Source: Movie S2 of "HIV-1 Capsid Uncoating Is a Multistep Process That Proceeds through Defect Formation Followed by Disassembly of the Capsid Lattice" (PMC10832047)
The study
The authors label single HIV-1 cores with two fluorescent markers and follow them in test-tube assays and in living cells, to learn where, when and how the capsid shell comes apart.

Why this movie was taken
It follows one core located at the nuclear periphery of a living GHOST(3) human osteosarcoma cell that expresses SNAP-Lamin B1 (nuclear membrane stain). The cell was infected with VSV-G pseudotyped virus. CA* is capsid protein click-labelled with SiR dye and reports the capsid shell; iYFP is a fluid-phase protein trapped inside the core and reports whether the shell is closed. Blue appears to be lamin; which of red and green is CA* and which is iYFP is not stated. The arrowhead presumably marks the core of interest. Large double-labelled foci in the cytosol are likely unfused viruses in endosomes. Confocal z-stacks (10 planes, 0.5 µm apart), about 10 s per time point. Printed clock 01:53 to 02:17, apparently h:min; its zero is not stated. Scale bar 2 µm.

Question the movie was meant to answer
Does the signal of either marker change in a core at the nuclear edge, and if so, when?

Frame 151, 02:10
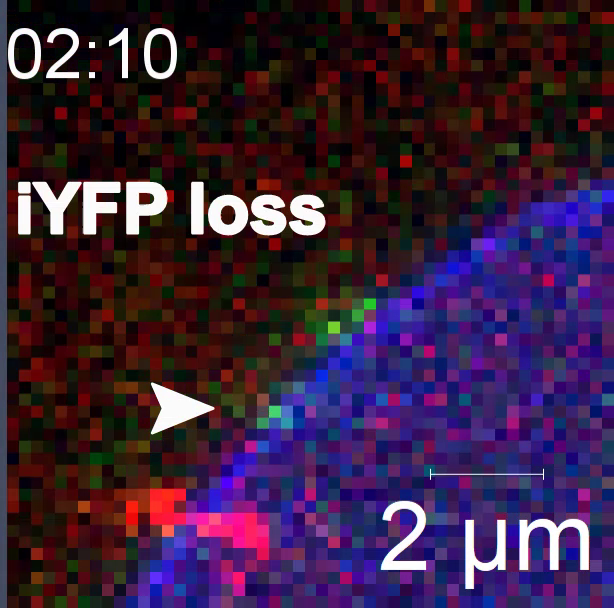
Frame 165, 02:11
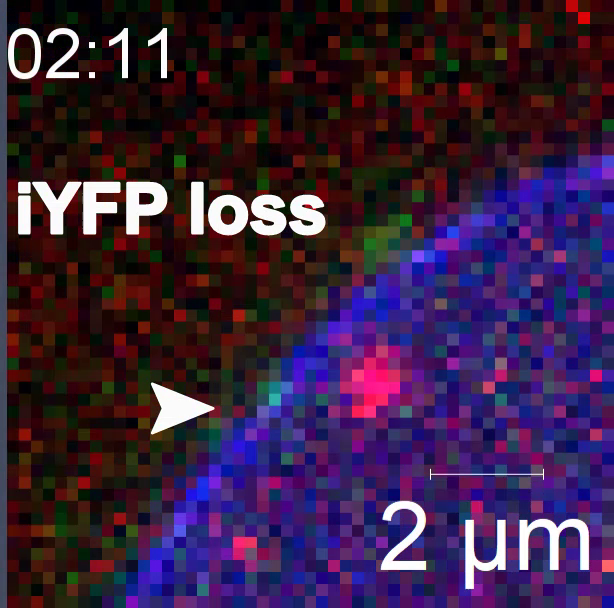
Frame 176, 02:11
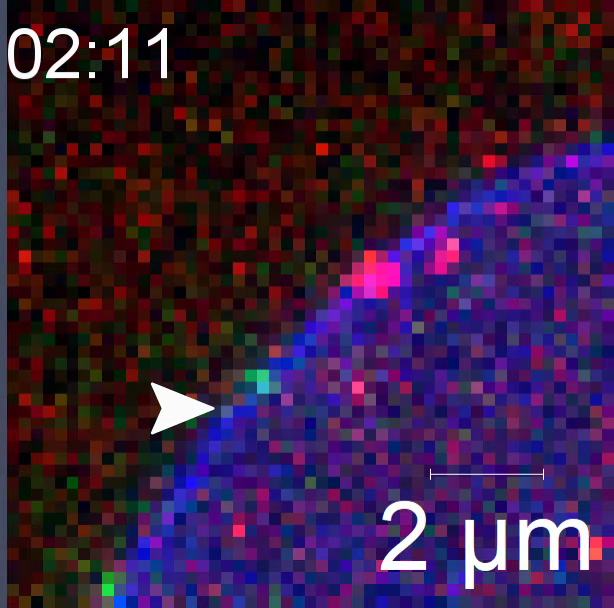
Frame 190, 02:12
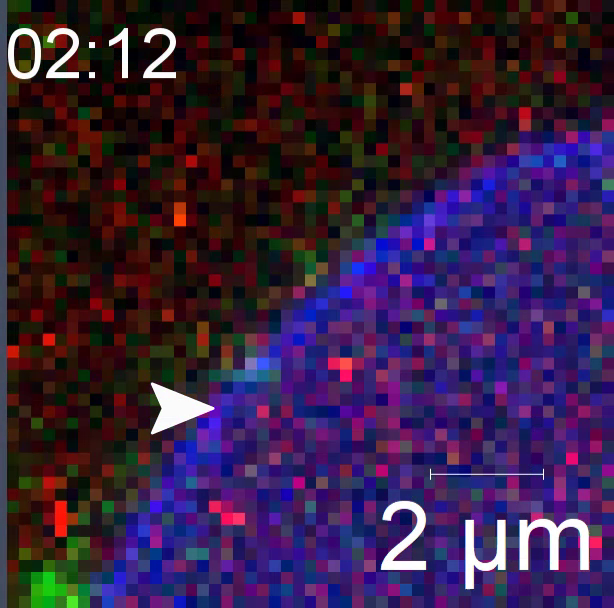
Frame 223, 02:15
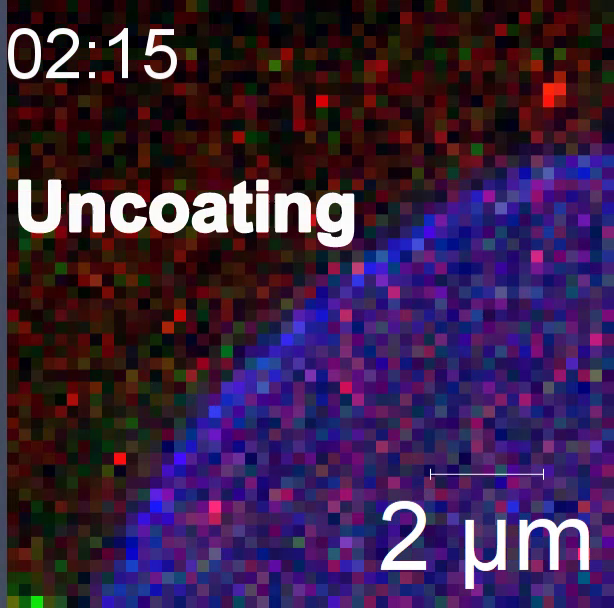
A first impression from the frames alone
One core at the nuclear envelope loses iYFP abruptly, then loses its CA* lattice over minutes. Seen: both markers overlap on the rim into 02:09. From 02:10 the core is CA* without lasting iYFP. CA* stays compact to about 02:12, pales through 02:13 to 02:14, and is no stronger than empty rim at 02:15. Known: a fluid marker should leave quickly through a breach, while lattice-bound CA* leaves only as the lattice comes apart. Inference: the shell cracked while largely standing and then disassembled over about three minutes, without a visible step away from the envelope. An opened but standing shell lasting minutes at the nuclear edge is the central result, though it comes from one dim core and its side of the pore is unknown.

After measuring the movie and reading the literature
HIV core opens, then fades, at nuclear edge
In the one HIV core followed at the edge of the nucleus, a trapped fluid marker vanishes abruptly while the shell protein stays bright for about two minutes and then fades; the paper already plots this core, and whether a faint shell remnant outlasts the 'Uncoating' caption is unsettled.

Two tests the full claim needs could not be run: raw z-stacks, to exclude axial movement, and a pore label, to show docking. One part of the observation, CA* back to empty-rim level at 02:15, was not confirmed.

The question was whether an HIV-1 core at the nuclear edge first loses its trapped fluid marker and only later its capsid protein. In 1 of 1 rim core it does, and the source paper says so.

The movie repeats frames, so I reduced 266 frames to 147 distinct stacks, tracked the core with drawn marks masked, and measured both markers against local background. The fluid marker (red) stays near 350-400 units to 02:09, then drops to 84±31 and 39±28, within clean rim controls. A step at frame 148 (bootstrap about 141-152) fits better than a line or exponential, which argues against ordinary bleaching. Capsid signal (green) does not fall at that moment (483±37 before, 580±54 and 628±49 after), which argues against simple loss of focus. A bright red object passes nearby, but iYFP stays absent after it leaves. Both markers also read low in frames 111-130, at least partly mis-tracking.

Capsid signal falls from about frame 180, two minutes later, and is low by about frame 227. A ramp fits barely better than a step, so 'gradual' is weak. From iYFP loss to the caption is about 29 stacks, close to 4.8 min.

After the caption, a faint green spot may remain. The same tracking gives 200 at the core against 16-74 at ten of eleven displaced positions, the eleventh reading 164. Aligned to one red nuclear dot without using green, it is 199 then 158, controls averaging about 10; aligned to a second dot it is only 28 then 56, near background. It could be capsid protein or an unrelated structure; this is unsettled. In cytosolic Movie S1 the capsid signal falls to about a tenth, which speaks against a general remnant.

The order of loss repeats in 2 of 2 other two-marker movies examined: S1 measured, S4 by eye. Neither is at the rim, and no drug control was analysed.

Seen: order of signal loss. Inferred: breach, disassembly and pore docking.

Figure 3C-D presents this very core, and Figure 3E has 13 NPC-localised cores. The plotted trace ends at 135 min; the authors say small residual CA is below their detection. Two-step loss in vitro and remnants after envelope uncoating were known. The finding is the paper's own result, with a caution about how complete the last step is.

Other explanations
1. Core leaves focus at 02:10: argued against, CA* at the same spot does not drop. About 3%.
2. iYFP bleaching: argued against by the step and flat pre-step slope. About 5%. A chance step of the last few fluorophores is not strictly excluded.
3. A bright red object passing at frames 144-164 distorts the iYFP background: argued against, iYFP is still absent at frames 175-266, after it has moved on. About 3%.
4. The later CA* fall is SiR bleaching or axial movement: against, CA* is flat to frame 180, lamin at the spot persists, and the authors' lamin trace is stable. For, raw z-stacks are not available. About 15-20%, for the CA* decline alone.
5. The late green remnant is an unrelated rim structure, another CA* particle, or partly a tracking bias: for, green foci pass nearby and dot-2 alignment gives almost background; against, continuous position from the core and dot-1 alignment. About 70% together.

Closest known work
Nearest: PMC10832047 (source; passages opened, Figs 3-4 and supplement text seen). Same core, same claim, so nothing of the main finding is left as new. It also reports about 33% residual CA* after opening in vitro before terminal loss. Left over: only the unsettled green remnant after the caption.
PMC6039174 (passages opened): in vitro, a GFP solution-phase marker is released at capsid opening and the lattice then disassembles; some CA may stay with viral RNA. Same order, but not in cells or at the nuclear envelope.
PMC7693591 (passages opened): CypA-DsRed, an indirect CA marker, is lost at the nuclear envelope with a small CDR/CA remnant staying on the complex. Same place and a comparable remnant, but no fluid marker.
PMC4913920 (search abstract only, not opened): single-core uncoating with CypA-DsRed in vitro and in cells.

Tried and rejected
A first wide-step tracker locked onto the drawn arrowhead; replaced by a masked, anchored tracker. Lamin registration alone was rejected as a fixed frame, because it can slide along the smooth rim and the core and nuclear red dots drifted together in it. The dip of both channels in frames 111-130 was not pursued, being at least partly mis-tracking. An idea that the remnant is firmly shown was narrowed, because the two red-dot alignments disagree.

